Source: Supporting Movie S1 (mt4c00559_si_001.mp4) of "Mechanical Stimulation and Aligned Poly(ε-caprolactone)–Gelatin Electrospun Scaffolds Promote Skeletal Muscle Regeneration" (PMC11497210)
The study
The authors seed mouse C2C12 myoblasts on electrospun poly(ε-caprolactone)–gelatin scaffolds with random or aligned fibres, switch them to differentiation medium after 4 days, and culture them for 2 weeks with or without cyclic stretching in a bioreactor. They then assess viability, morphology, cytoskeleton and function.

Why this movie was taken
It belongs to the functional tests at about day 14. The caption says only that the scaffold was mechanically stimulated; the text indicates an aligned-fibre one. Cells are loaded with Fluo-4 AM (green, brighter when calcium enters the cells) and viewed on a confocal microscope (488 nm laser; 10× is stated for the functional assay). Single panel. Electrical pulses come from the bioreactor's signal generator; the protocol used 0.2, 0.5, 1, 1.5 and 2 Hz, 30 s each, later 1 Hz again and a high-potassium solution. Which parts the movie covers, its frame interval and its scale are not stated.

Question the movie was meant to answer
Does the calcium signal of these cells change during electrical stimulation, and does any change depend on the frequency applied?

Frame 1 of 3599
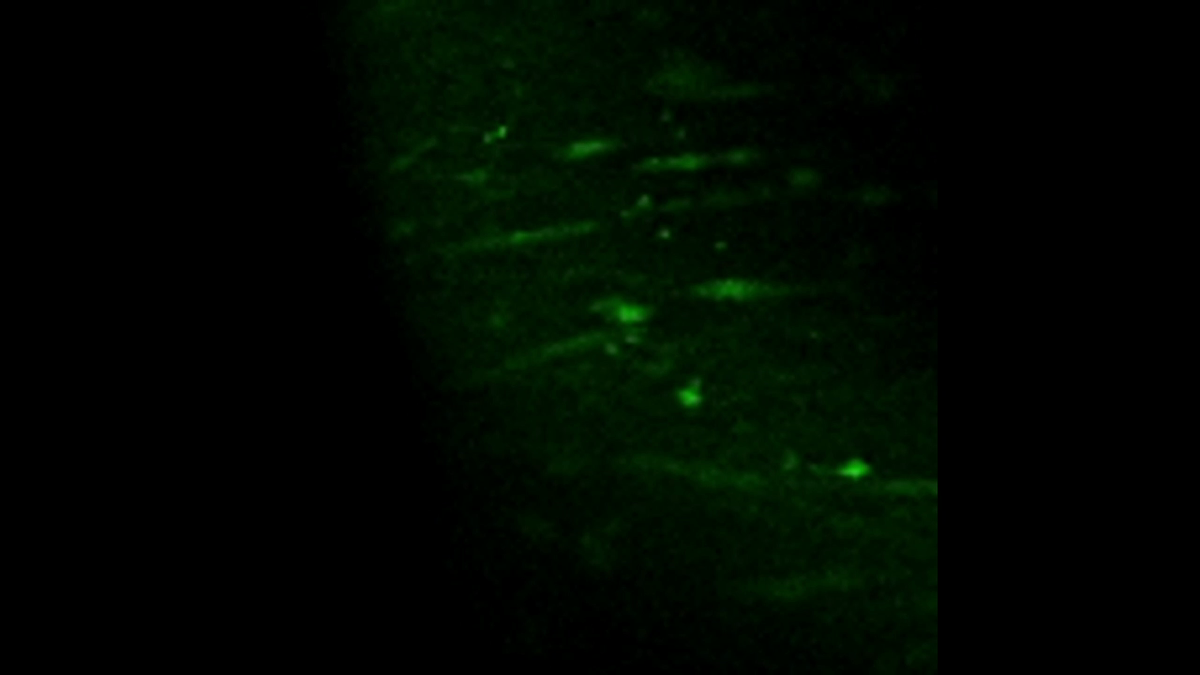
These are C2C12 muscle cells after about two weeks on the scaffold, and many have stretched into slender spindles and strips lying roughly parallel, as expected if the fibres guide their growth. Some are probably myotubes, made by fusion of myoblasts, but Fluo-4 shows neither nuclei nor sarcomeres, so fusion and maturity cannot be judged here.

In mature skeletal muscle, a depolarised membrane moves the voltage sensor Cav1.1, which opens RyR1 in the sarcoplasmic reticulum. Calcium floods the cytosol, binds troponin C to permit contraction, and is pumped back by SERCA. The electrical pulses test whether these cells have built that pathway. A competent cell should flash once per pulse, and flashes should merge as frequency rises if calcium clearance outlasts the interval between pulses.

For now, the elongated cells hold a dim to moderate Fluo-4 signal, compatible with low resting calcium, though one frame cannot show whether stimulation has begun. A few compact cells are much brighter; they may be unfused or damaged cells with raised calcium, or simply thicker or more heavily loaded with dye. The empty region beside them is probably beyond the scaffold edge or out of focus, so its darkness says nothing about calcium.

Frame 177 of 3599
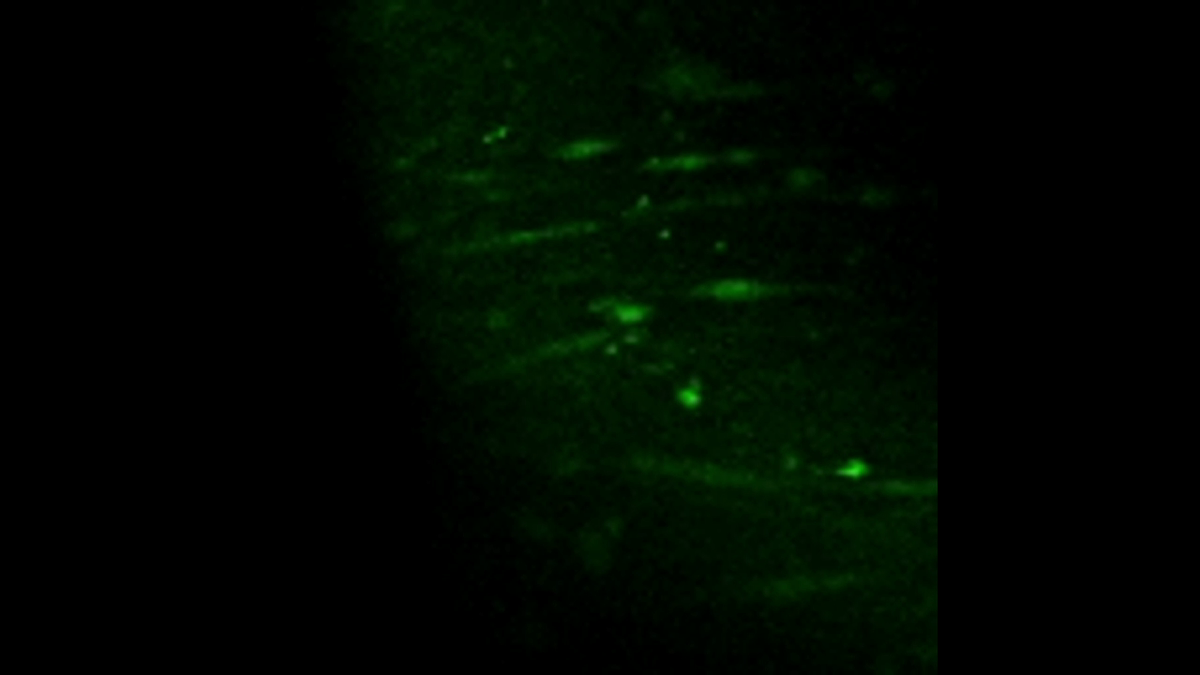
The muscle cells appear to stay at rest: neither the elongated cells nor the compact ones show a Fluo-4 change beyond flicker, so no calcium release large or lasting enough to stand out is visible. Nor do the cells shorten or shift against their neighbours, so there is no sign of contraction.

The steadiness suggests that calcium leak and entry are balanced by pumping through SERCA and the plasma membrane, probably before the first pulses. It could also mean that pulses have begun and these cells do not respond, or that flashes were too brief to be caught at the moments compared; without a stimulus mark or frame interval, these cannot be separated.

The compact bright cells hold their brightness, which argues against their having been caught mid-transient in the first frame. Heavier dye loading, greater thickness or lastingly raised calcium all remain possible. This stretch gives a provisional baseline for judging later responses.

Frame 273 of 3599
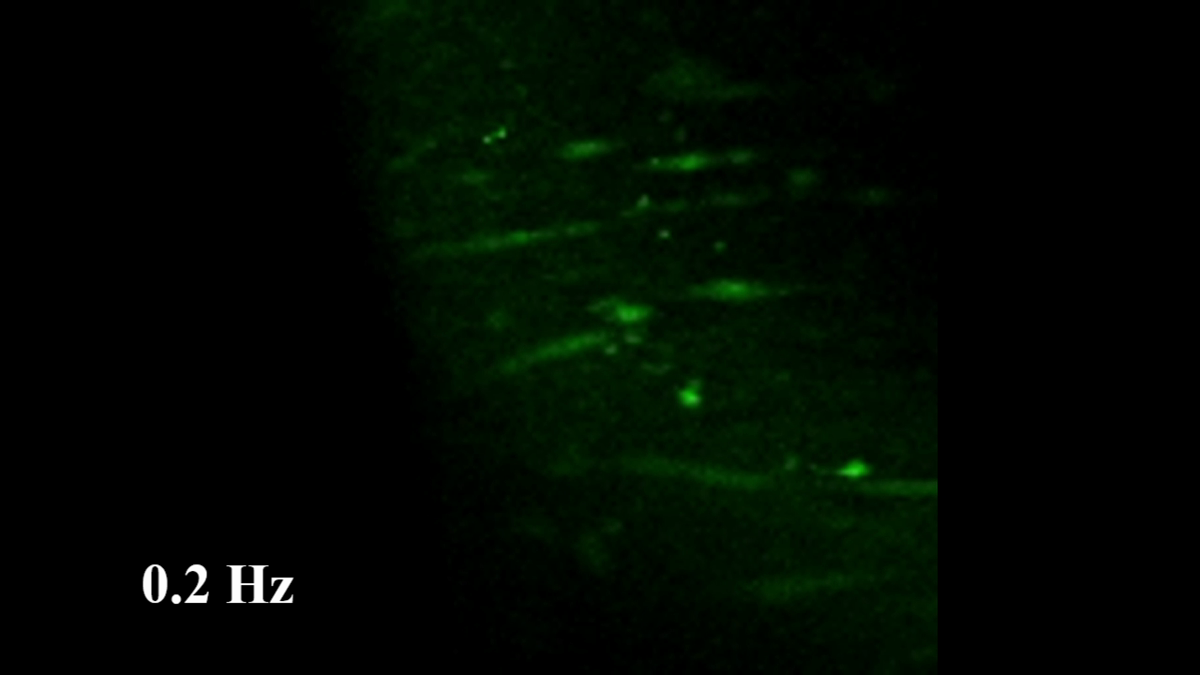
Several elongated cells answer the electrical pulses, now marked as 0.2 Hz, or one every 5 s. The strip beside the compact cluster flashes three times, weakly at first and then twice by about a quarter above rest. The flashes are 30 movie frames apart, so if each follows a pulse, six movie frames span one second. The long strip nearer the scaffold edge, an upper spindle farther from that edge and the continuation of the long lower strip rise at the same moments, while the compact cells do not. That argues against a general rise in illumination.

Depolarisation is probably releasing calcium from the sarcoplasmic reticulum, with some entry from outside possible; Fluo-4 cannot distinguish these sources. Pumps clear about nine tenths of the two full rises within roughly a second, long before the next pulse. The weaker first flash may only have been caught off its peak. Responses limited to some cells would fit uneven differentiation or excitability.

The strips look longer when bright, probably because calcium lifts their faint ends into view; the compact neighbours do not visibly move with the flashes, so movement through focus explains little. The even spacing and the label's arrival support reading the earlier quiet stretch as a pre-stimulation baseline.

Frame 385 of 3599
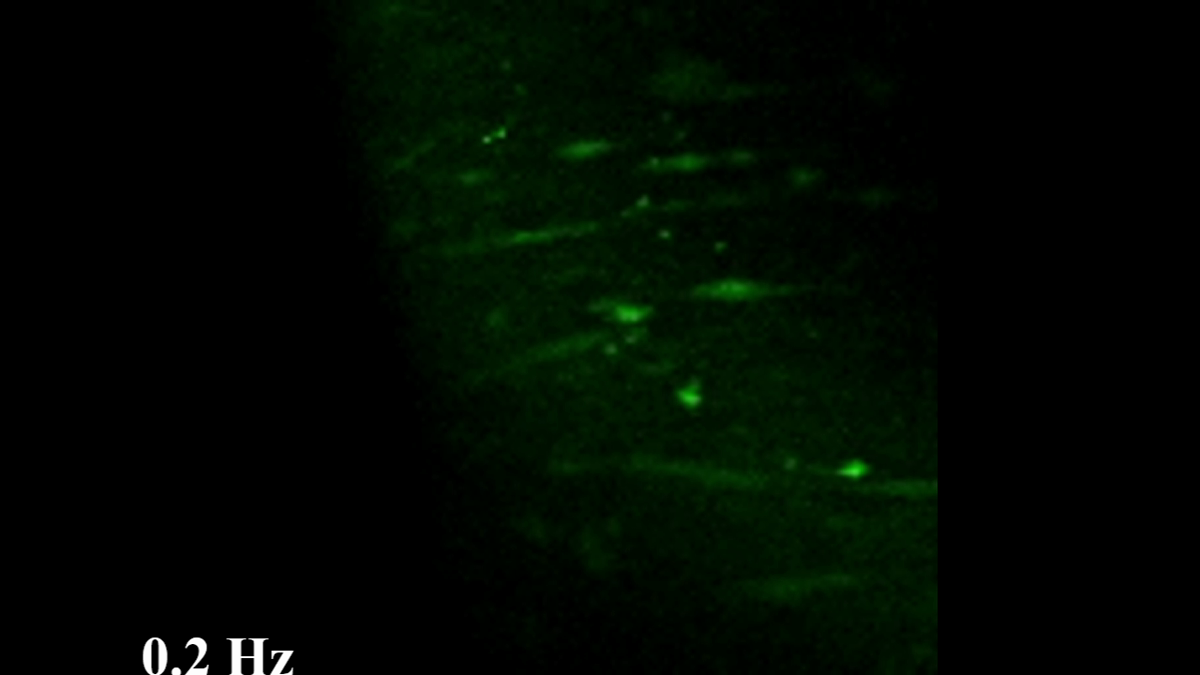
The elongated muscle cells flash three more times at the same 5 s spacing, which makes calcium release on each 0.2 Hz pulse the best reading. The strip beside the compact cluster, the strip near the scaffold edge, the upper spindle and the lower strip's continuation rise together, each time to about the same height, and the clearest is back near rest about a second later. Counted with the earlier flashes, the block holds six, which is what one response per pulse would give in the stated 30 s. Separate cells rising together at this rhythm points to a common trigger, the electrical field depolarising each of them, rather than independent spontaneous release.

The compact cells stay nearly constant and in place, so a brightness change or drift of the whole field does not explain the flashes.

The resting level between flashes does not climb and the flashes do not shrink, so SERCA and membrane pumps probably refill the stores and restore low calcium within each gap. The cells fall quiet as the label leaves.

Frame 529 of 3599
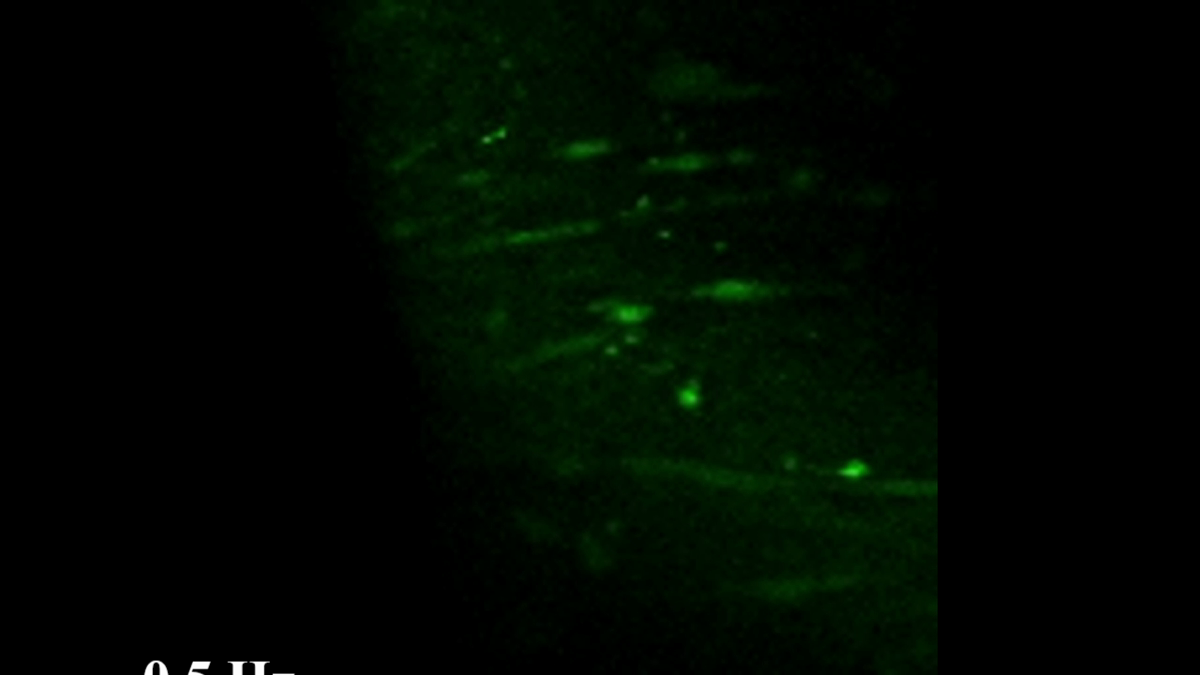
The muscle cells rest between two stimulation blocks. While no frequency is marked, the elongated cells hold a low, nearly even Fluo-4 signal, with no shared rise like those under the 0.2 Hz label, although very brief flashes could fall between the roughly one-second steps compared. This supports pulses as the trigger for the earlier rises. The cells also show no lasting build-up, so whatever calcium was released has probably been returned to the sarcoplasmic reticulum by SERCA or expelled across the membrane.

As the 0.5 Hz label arrives, the strip beside the compact cluster, the edge strip and the lower strip vary only within flicker. The cells have not yet visibly answered the faster pulses, now 2 s apart. The compact cells remain steady.

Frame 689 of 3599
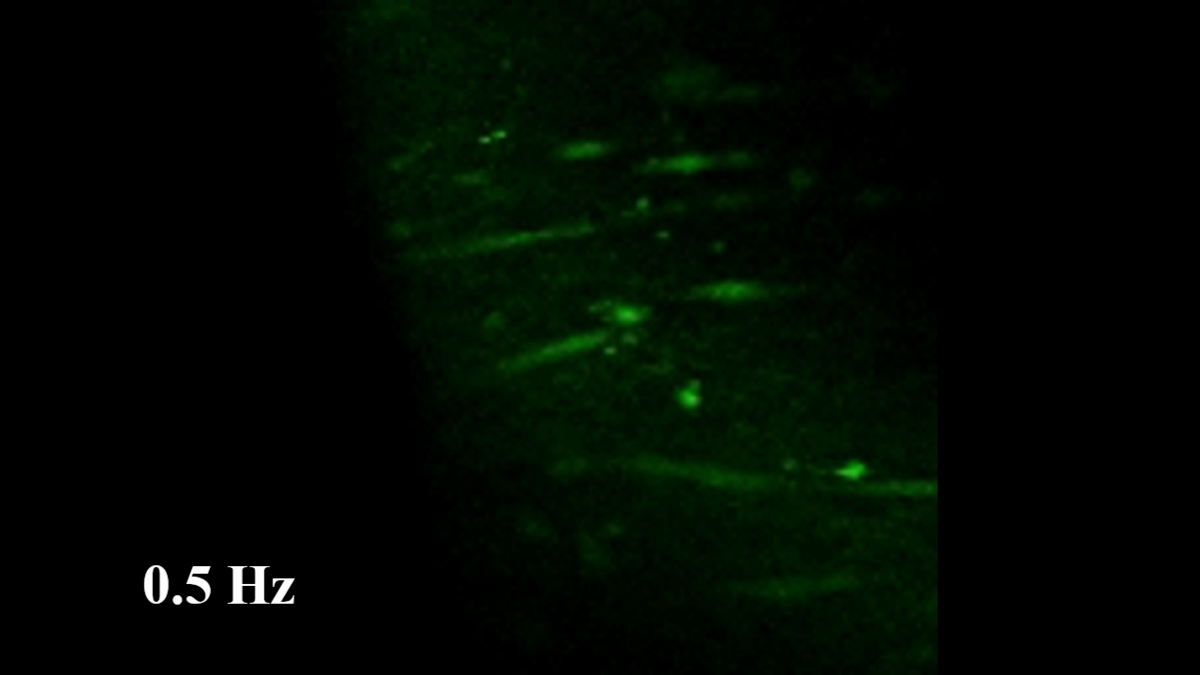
The elongated muscle cells now flash on each 0.5 Hz pulse. The strip beside the compact cluster brightens twelve times in this stretch, once every 2 s, and has dimmed each time by the image a second later. At least six elongated structures join in step, including the edge strip, the upper spindle and, more weakly, the long lower strip, whose continuation away from the edge responds clearly. The compact cells barely change, so this is not a field-wide brightness shift. The short spindle near the upper edge and the spindle below the lower strip stay silent, so these pulses recruit only part of the population.

The clearest strip rises by about two fifths above rest, more than at 0.2 Hz. Larger release is possible, but these images may simply catch the flashes nearer their peak. The strips look longer when bright because calcium lifts their faint ends above background; the compact cells farther from them do not move in time with the pulses, so there is no sign that a twitch produces the signal.

Between flashes the signal falls nearly to its starting level, so clearance by SERCA and membrane pumps keeps pace with pulses 2 s apart, with no sign of summation.

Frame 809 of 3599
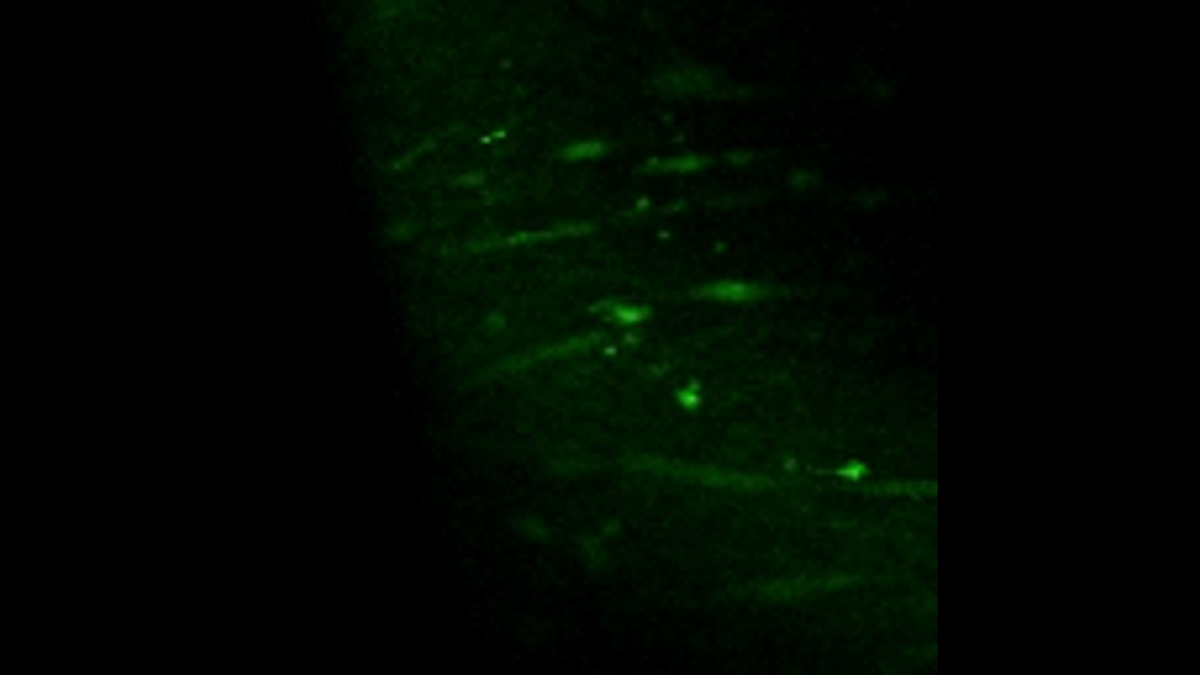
The elongated muscle cells keep flashing to the very end of the 0.5 Hz block and then stop at once. The strip beside the compact cluster, the strip nearer the scaffold edge and the upper spindle flash three more times while the label is in place, making fifteen in the block, as one response per pulse would give over 30 s. The strip's flashes are almost as tall at the end as at the start, so release has hardly weakened.

Once the label leaves, no cell flashes again at the moments compared. The signal settles at the level it reached between flashes, so the cells carried little extra calcium out of this block. With no new release triggered, SERCA and membrane pumps have little left to clear. This second quiet gap further strengthens the link between pulses and calcium rises. The compact cells stay steady, and no cell visibly shortens.

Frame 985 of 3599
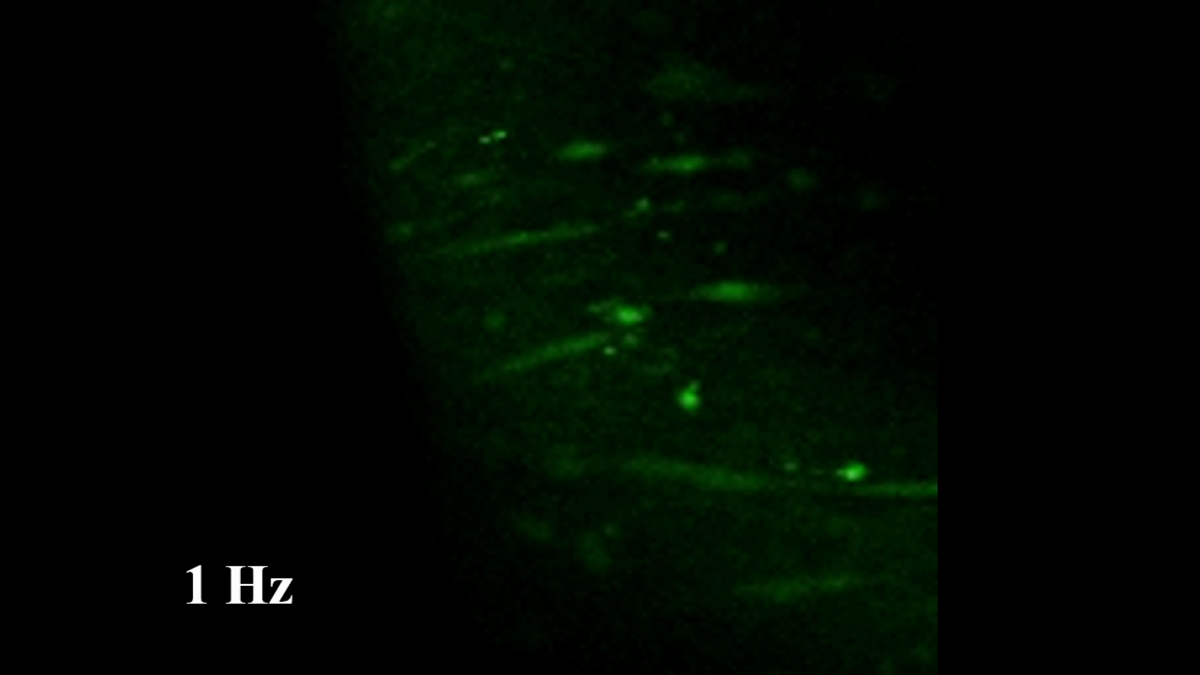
The elongated muscle cells leave their rest and begin a third response as the 1 Hz label comes in. The strip beside the compact cluster, the edge strip, the upper spindle and the lower strip's continuation are all brighter in the first second of the label, while the compact cells barely change. Three label-matched onsets in the same cells make pulse-triggered calcium release the most likely cause.

The signal then looks raised rather than flashing, but this cannot be read as flashes merging. The images compared come once a second, in step with the pulses, so they catch the same phase of every flash and would never show the dips. These cells cleared most of each rise within a second at slower rates, so separate flashes are more likely; in other C2C12 myotubes, calcium rises stay synchronised with 1 Hz pulses (PMC3534077).

The strip beside the cluster starts about a quarter above rest and ebbs to roughly half that rise. Each pulse may release a little less, or the images may be slipping to a later phase of the flash. Calcium is not climbing.

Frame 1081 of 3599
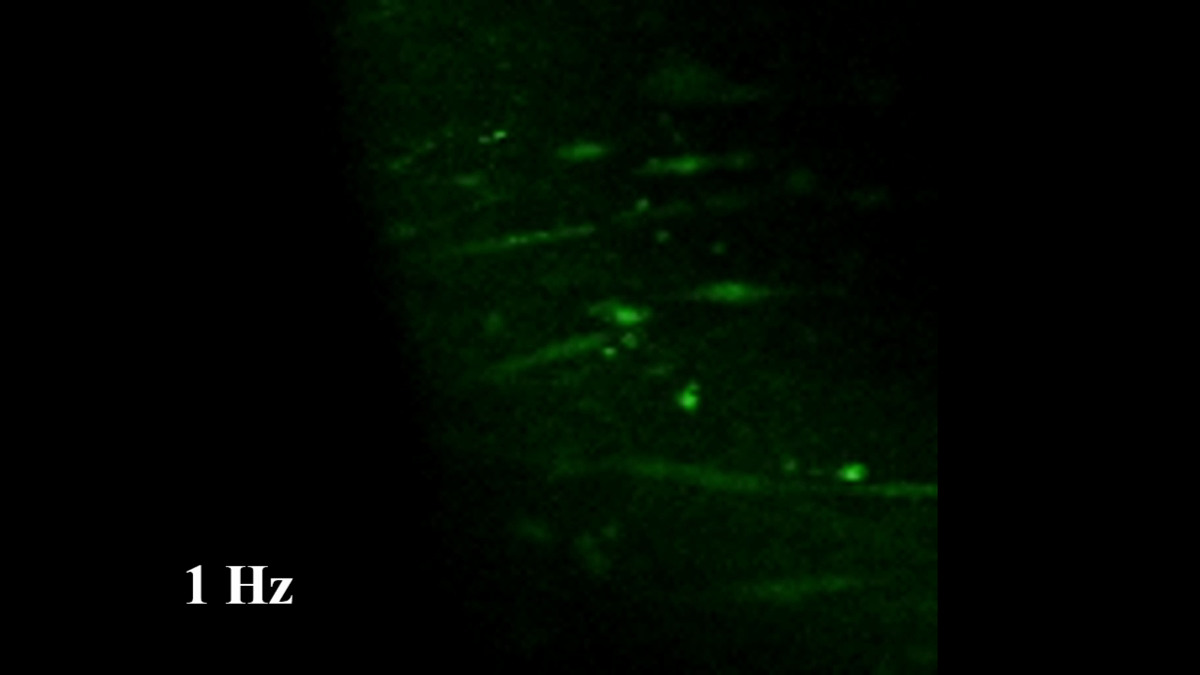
The elongated muscle cells hold a steady response to the 1 Hz pulses. The strip beside the compact cluster stays about a tenth above its earlier rest, and the upper spindle and the lower strip's continuation also stay raised, with no progressive rise. The edge strip is now close to its own rest. The compact cells change little.

The lack of visible separate flashes says little about the cells, because images taken once a second meet every pulse at the same phase. The steady level does show that successive pulses give similar responses, so release and pumping by SERCA and the plasma membrane are in balance over this stretch, and runaway calcium loading is unlikely. It does not show incomplete clearance between pulses.

The earlier ebb has levelled off, so any weakening of release was limited. No cell visibly shortens; slow scaffold drift affects responding and compact cells alike, and contraction is not evident.

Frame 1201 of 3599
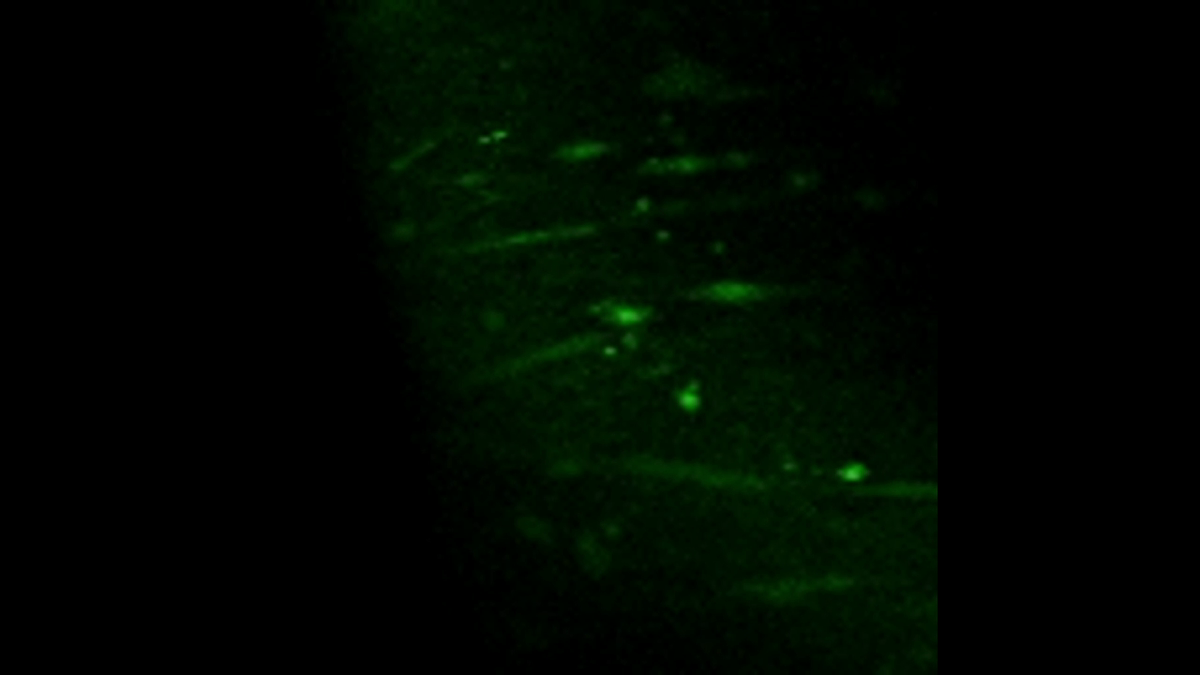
The elongated muscle cells drop back to rest as soon as the 1 Hz pulses end. The strip beside the compact cluster, the upper spindle and the lower strip's continuation lose their raised signal together within about one to two seconds, then stay flat. The long lower strip falls a little more slowly, and the strip nearer the edge, already near rest, hardly changes. The compact cells hold steady.

This sharp, shared fall shows that the raised level depended on the pulses rather than on drift or dye. SERCA and membrane pumps would be expected to clear the last flash this quickly. The fall cannot prove summation, however: it looks the same whether calcium had stayed up between pulses or the images had simply caught each separate flash at the same phase.

The signal returns to the level held before the block, so no calcium load is left behind, and no spontaneous flash stands out in the gap.

